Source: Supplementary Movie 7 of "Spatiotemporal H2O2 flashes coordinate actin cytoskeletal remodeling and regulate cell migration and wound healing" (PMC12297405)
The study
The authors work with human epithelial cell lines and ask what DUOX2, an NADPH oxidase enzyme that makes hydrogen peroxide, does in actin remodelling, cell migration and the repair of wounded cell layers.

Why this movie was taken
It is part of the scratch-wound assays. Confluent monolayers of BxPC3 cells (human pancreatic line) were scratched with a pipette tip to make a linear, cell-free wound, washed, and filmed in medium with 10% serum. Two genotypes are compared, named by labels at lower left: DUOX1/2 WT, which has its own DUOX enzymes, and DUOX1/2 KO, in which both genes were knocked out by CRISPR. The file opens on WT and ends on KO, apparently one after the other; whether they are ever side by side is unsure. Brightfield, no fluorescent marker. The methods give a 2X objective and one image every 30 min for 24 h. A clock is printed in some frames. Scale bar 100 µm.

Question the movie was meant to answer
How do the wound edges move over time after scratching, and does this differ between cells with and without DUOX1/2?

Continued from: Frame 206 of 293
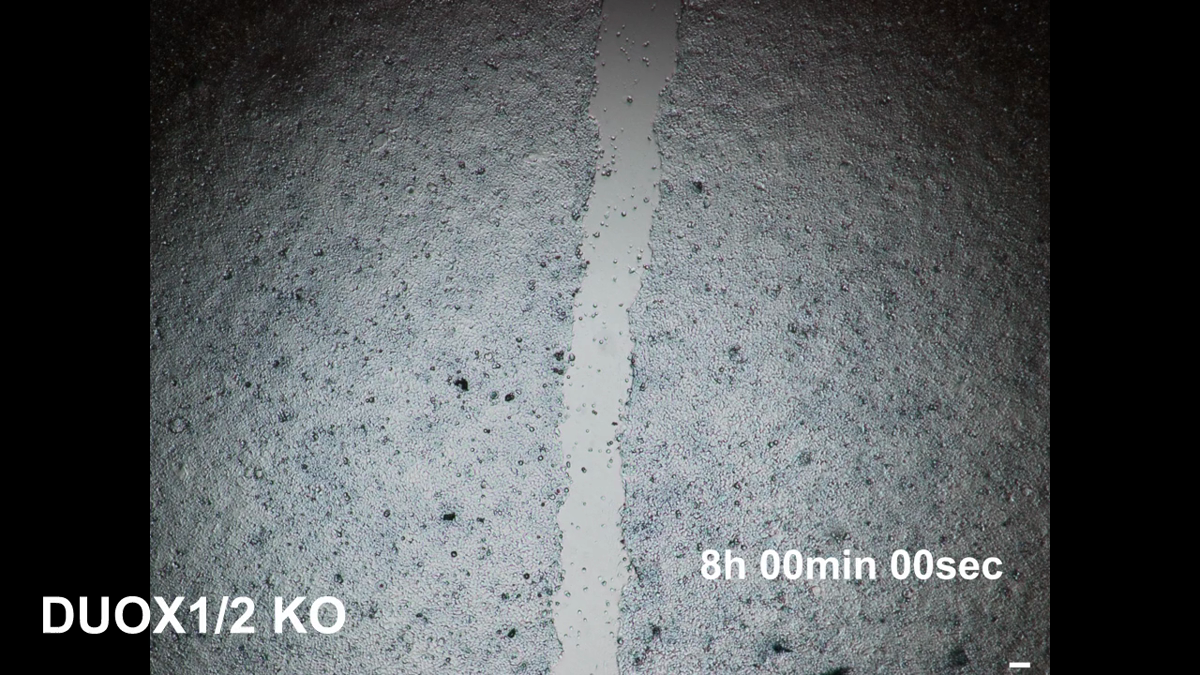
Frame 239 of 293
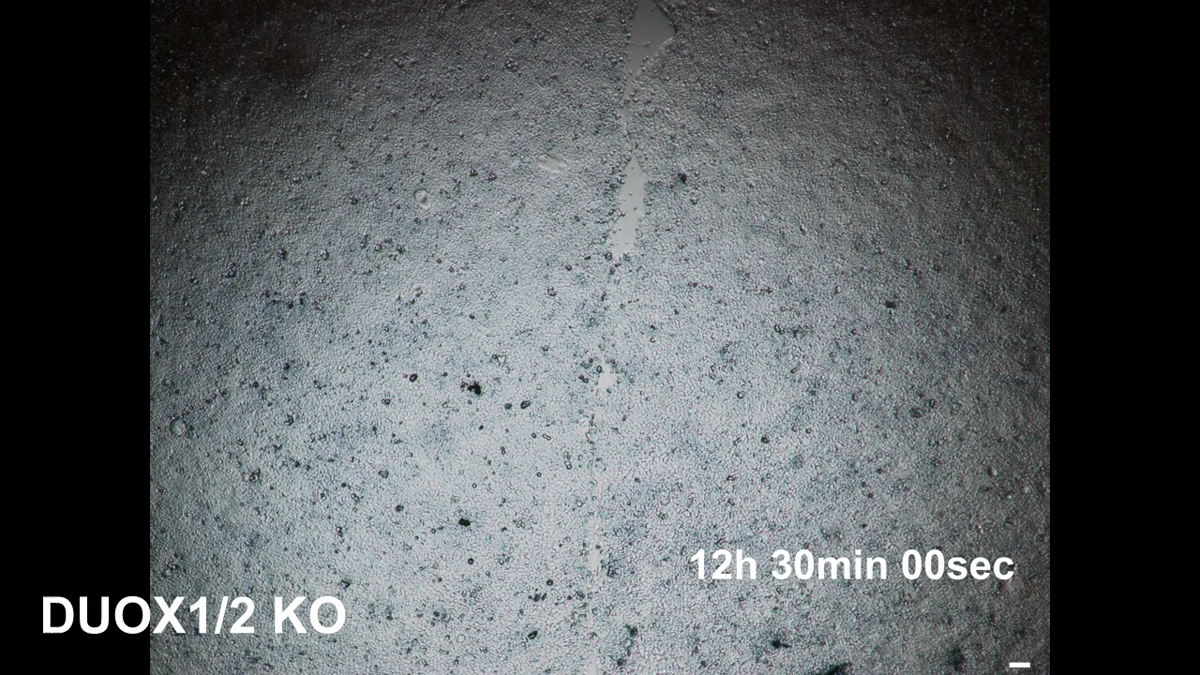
The knockout sheet has closed most of its wound, so DUOX1 and DUOX2 are not needed for opposing fronts to meet. The gap shrank from about 0.3 mm to a fine, broken seam along most of its length, each margin advancing at about 26–31 µm/h up to 11 h, somewhat below the earlier peak but with no stall before contact. Touching began near 11 h 30 min at the narrowest points and spread over the next hour. Wild type at this age still had a gap of roughly 0.8–1.2 mm.

The remaining pockets, the widest about 0.2 mm across, lie mainly where the wound was wider or the margin concave. Their order of closure fits fairly uniform crawling, though a contractile cable could now help shrink them. Near-edge clumps moved about 0.15 mm inward and bodies some 0.5 mm back about 65–80 µm, while a distant one stayed put, so traction was still passed rearward.

In other epithelia, meeting edges stop protruding and build cadherin junctions; that step is unresolved here.

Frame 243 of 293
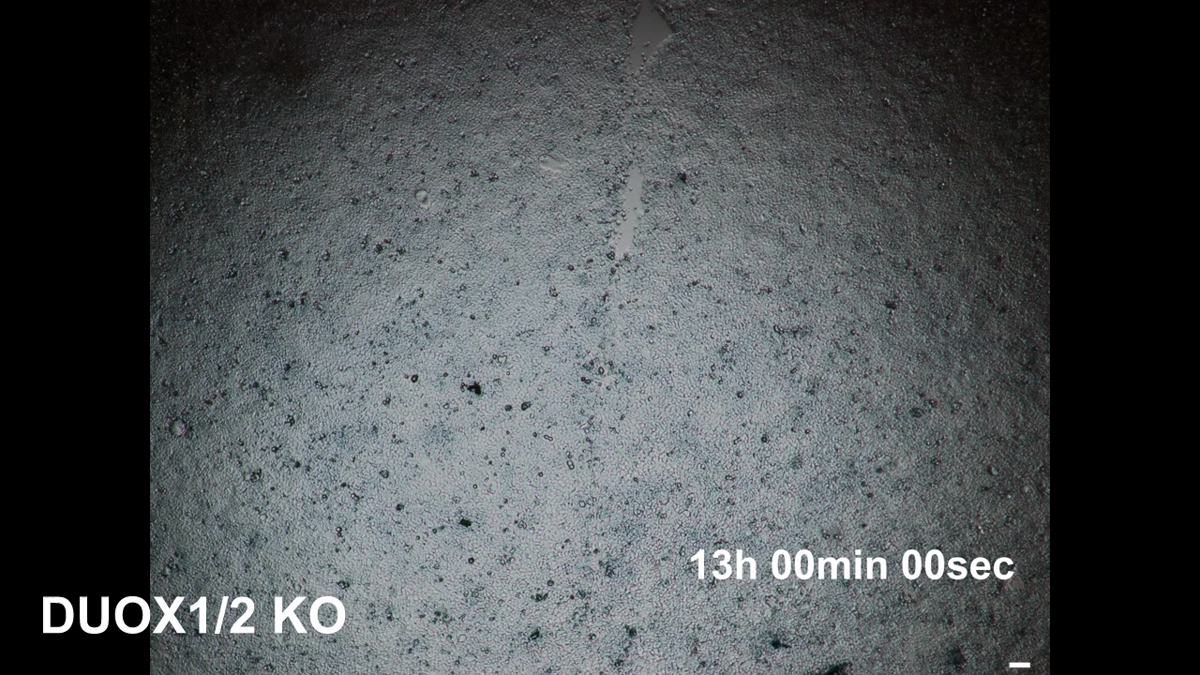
The knockout sheet is sealing its last gaps. In this half hour the fine seam along most of the wound has disappeared into continuous cell texture, and the small pocket midway along it has shrunk to a speck or closed. Opposing cells are therefore now in contact, and probably building cadherin junctions across the line, though brightfield cannot show those.

Two larger pockets remain. The middle one narrows from about 0.14 to 0.1 mm, so each margin still gains some 20 µm, close to the earlier crawling speed. One of its ends also shortens by about 50 µm, as expected where converging edges meet and zip together. It becomes a thin slit and the other pocket keeps angular corners. A dominant contractile cable would tend to round them, so crawling still seems the main driver.

Bodies far behind the seam show no clear displacement, and the overall dimming looks like lighting, so any remaining pull on deep rows is too small to detect.

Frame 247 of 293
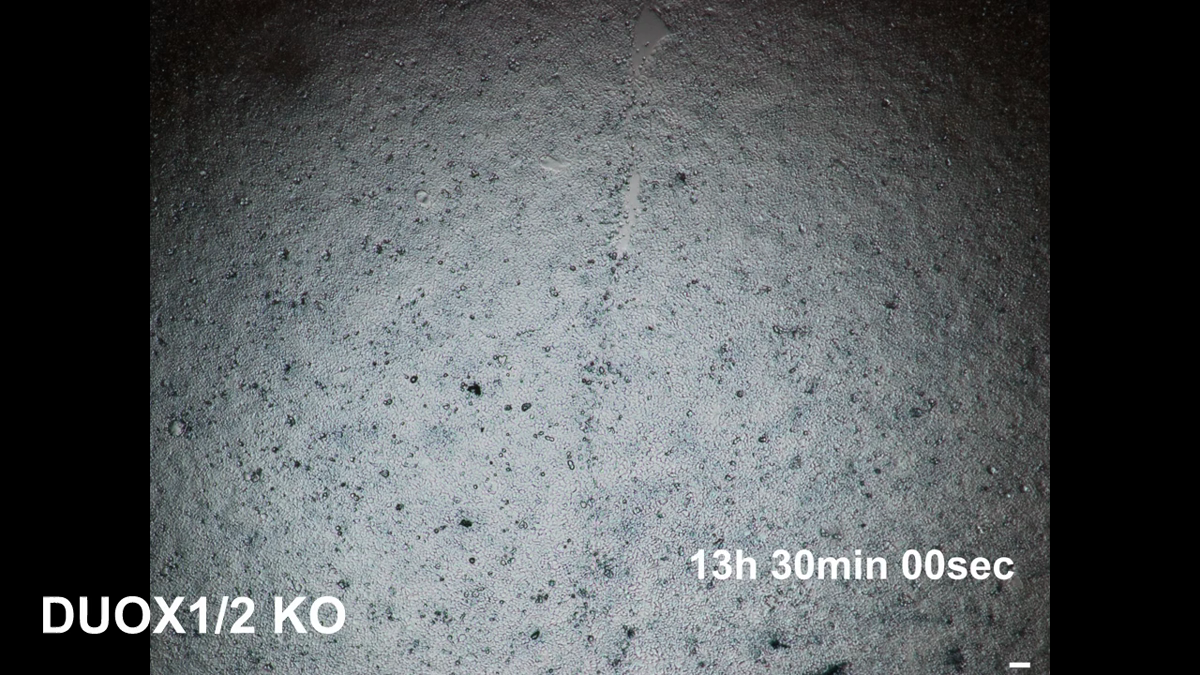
The knockout sheet keeps sealing its last two pockets, at much the same crawling pace. Over this half hour the middle slit narrows from about 0.1 to 0.06 mm at its widest, so each margin gains roughly 20 µm. It thins along most of its length but shortens only slightly at its ends, so sideways convergence now contributes more than end-to-end zipping. Near contact there is no clear slowing, although these distances are only one or two cell diameters.

The larger pocket has shrunk less in width, but its far end has drawn in to a point within view and its narrow lower tail has mostly closed. It keeps a pointed, angular outline rather than rounding up, which again favours crawling with local zipping over a dominant contractile ring.

Along the healed line the cells stay continuous and do not reopen, so the new contacts probably bear tension. Bodies deep in the flanks stay put, and the brightening there looks like lighting.

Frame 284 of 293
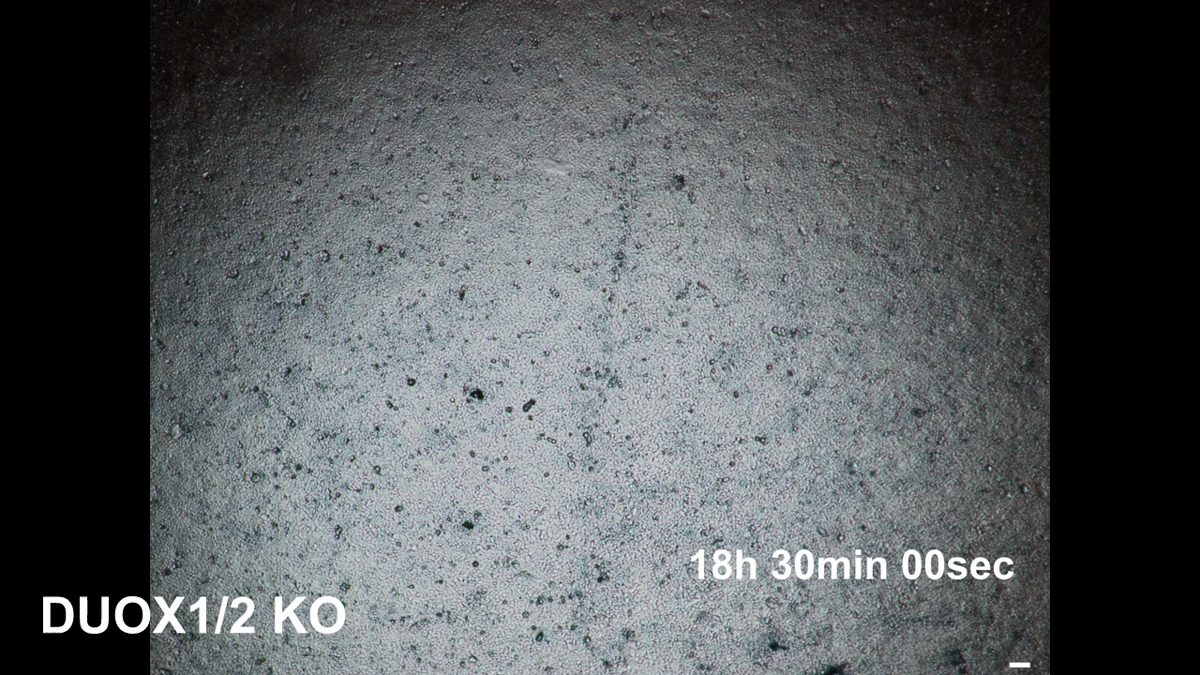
The knockout sheet has finished closing and has become largely still. The narrow slit is almost gone by 14 h and closed by 14 h 30 min. The larger pocket lasts longer: about 0.18 mm wide at 13 h 30 min, it is still some 0.1 mm at 15 h and 0.05 mm at 16 h, and is not visible by 16 h 30 min. Its sides converge at roughly 25 µm/h each, no faster than the earlier crawling, while its far point and tail also draw in. Ordinary crawling with zipping at the ends is therefore enough to explain its closure, although a late contractile cable cannot be excluded.

From 15 h clumps beside the closed parts of the wound keep their positions, with little net flow. Cells with neighbours on every side have probably stopped protruding, as contact inhibition does in other epithelia. Rounded bodies still line the seam, probably dead or loosened cells carried in by the margins.

The healed line does not reopen, so durable contact does not require DUOX1 or DUOX2. Wild type at this age was still open by about 0.6–0.95 mm. DUOX activity may therefore restrain closure. The peeled margins of that wild-type wound are a confounder, weakened because a clean-edged wild-type wound from the same study also retreated first.

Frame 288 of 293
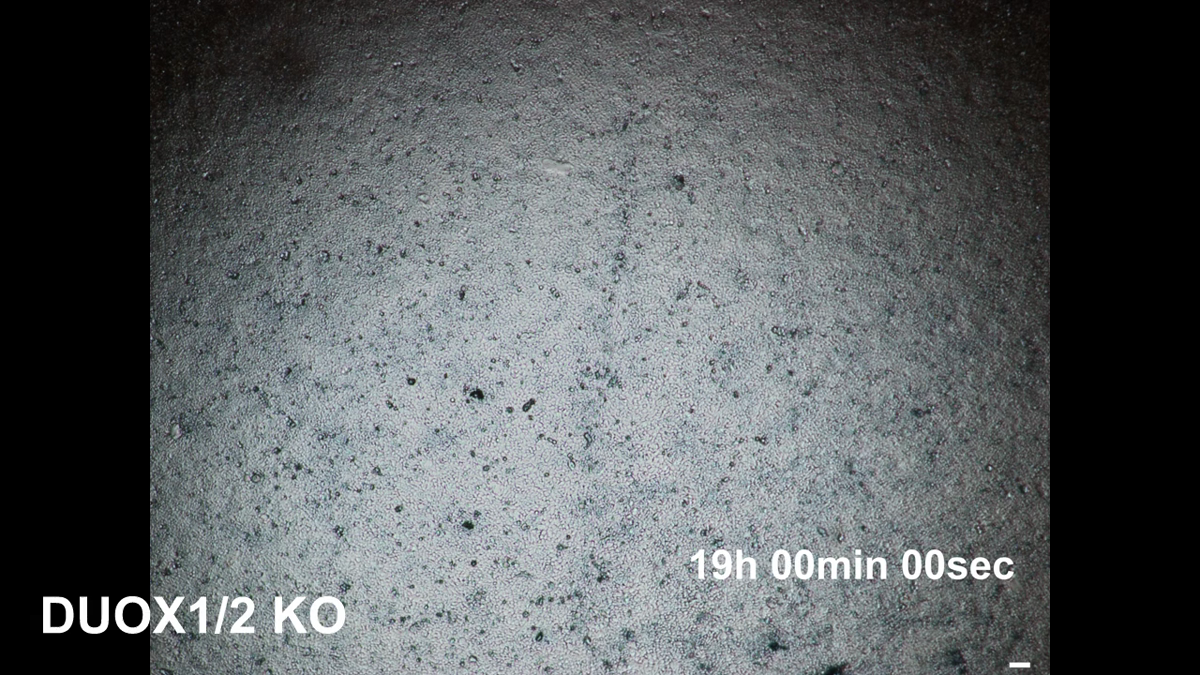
The knockout sheet stays closed and still, with no measurable change in this half hour. Clumps along the former wound and rounded bodies on both flanks keep their positions to within about a cell diameter, and no gap reappears along the healed line. The slight brightening of one flank looks like lighting rather than a cell response.

A layer still driven by edge traction would have shifted about 20 µm per margin in this time, so the directed pull has probably ended with the loss of free borders. Small back-and-forth movements of individual cells could continue unseen at this magnification. The stillness also suggests that forces across the join are roughly balanced, without the retreat seen early in wild type.

This matches the last wild-type time, 19 h, when that wound was still about 0.6–0.95 mm wide. The contrast combines wild type's early retreat with its slower crawling, and so does not measure migration speed alone.

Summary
A scratched epithelium repairs itself when edge cells grip the bare plastic and pull the rows behind them through cell junctions, against contraction of the sheet. In wild type, contraction dominated first, but only after about 2 h of near stillness. From about 2 h 30 min both flanks withdrew, including rows about 1 mm back, and the margins retreated at up to about 30 µm/h. The gap, about 0.6–0.75 mm at the start, averaged about 1 mm at its widest near 10 h. The turn began at the edge while deeper rows still withdrew. Both margins then crawled at nearly 25 µm/h, slowing to about 13 µm/h by 19 h, when the wound, still open by about 0.55–0.95 mm, was on average no narrower than at the start.

The DUOX1/2 knockout sheet had no such retreat. Its gap shrank from about 0.75 to 0.5 mm by 5 h, slowly at first; its margins then advanced at about 26–40 µm/h, drawing along cells about 0.5 mm back. Fronts first met near 11 h 30 min, and the last pocket closed between 16 h and 16 h 30 min. The layer then stayed closed and nearly still to 19 h. Lamellipodia, actin and peroxide were not visible, so the forces are inferred.

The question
The movie answers this partly. It clearly shows how the edges move: wild type retreats, then advances slowly (frames 1, 33, 60, 97, 134), while the knockout advances early and closes (frames 183, 202, 239, 284). Cells without DUOX1/2 therefore do not need these enzymes to migrate or seal, and here they closed sooner and crawled faster. That suggests DUOX activity promotes the retreat and so delays closure, but does not prove it. The wild-type margins here were peeled and folded, yet a clean-edged wild-type wound in another recording from this study (Supplementary Movie 8) also withdrew for about 3 h 30 min before advancing, so peeling alone is an unlikely cause. This movie has one wound per genotype, clonal differences are possible, there is no rescue, and losing both genes cannot single out DUOX2.

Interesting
1. The wild-type flanks withdrew for hours after a delay, and rows about 1 mm back moved nearly as far as, or farther than, those near the edge. This looks like active contraction of the whole sheet rather than recoil of the border. DUOX may raise contractility or weaken adhesion. In keratinocytes PIEZO1 drives local edge retraction (PMC8577841), so a calcium–DUOX route is a plausible guess. The movement is certain; its cause is not. Test with traction force microscopy, a myosin inhibitor, catalase and barrier-removal wounds that do not peel cells.

2. Peeled wild-type flaps compacted, then thinned and spread, pushing out the margin locally. Detached sheet may thus supply cells for repair. I am fairly confident of the thinning, less so of re-adhesion. Test with mosaic nuclear labels, phase imaging at higher magnification and integrin blocking.

3. Both layers began to move as sheets at about 2 h 30 min to 3 h, but in opposite directions: wild-type flanks away from the wound, knockout rows toward it. A shared delayed signal may mobilise the cells, with DUOX tipping the balance between contraction and traction. The timing is measured; the shared signal is a guess. Test by adding catalase or a myosin inhibitor just before 2 h and by re-expressing active or inactive DUOX2 in the knockout.

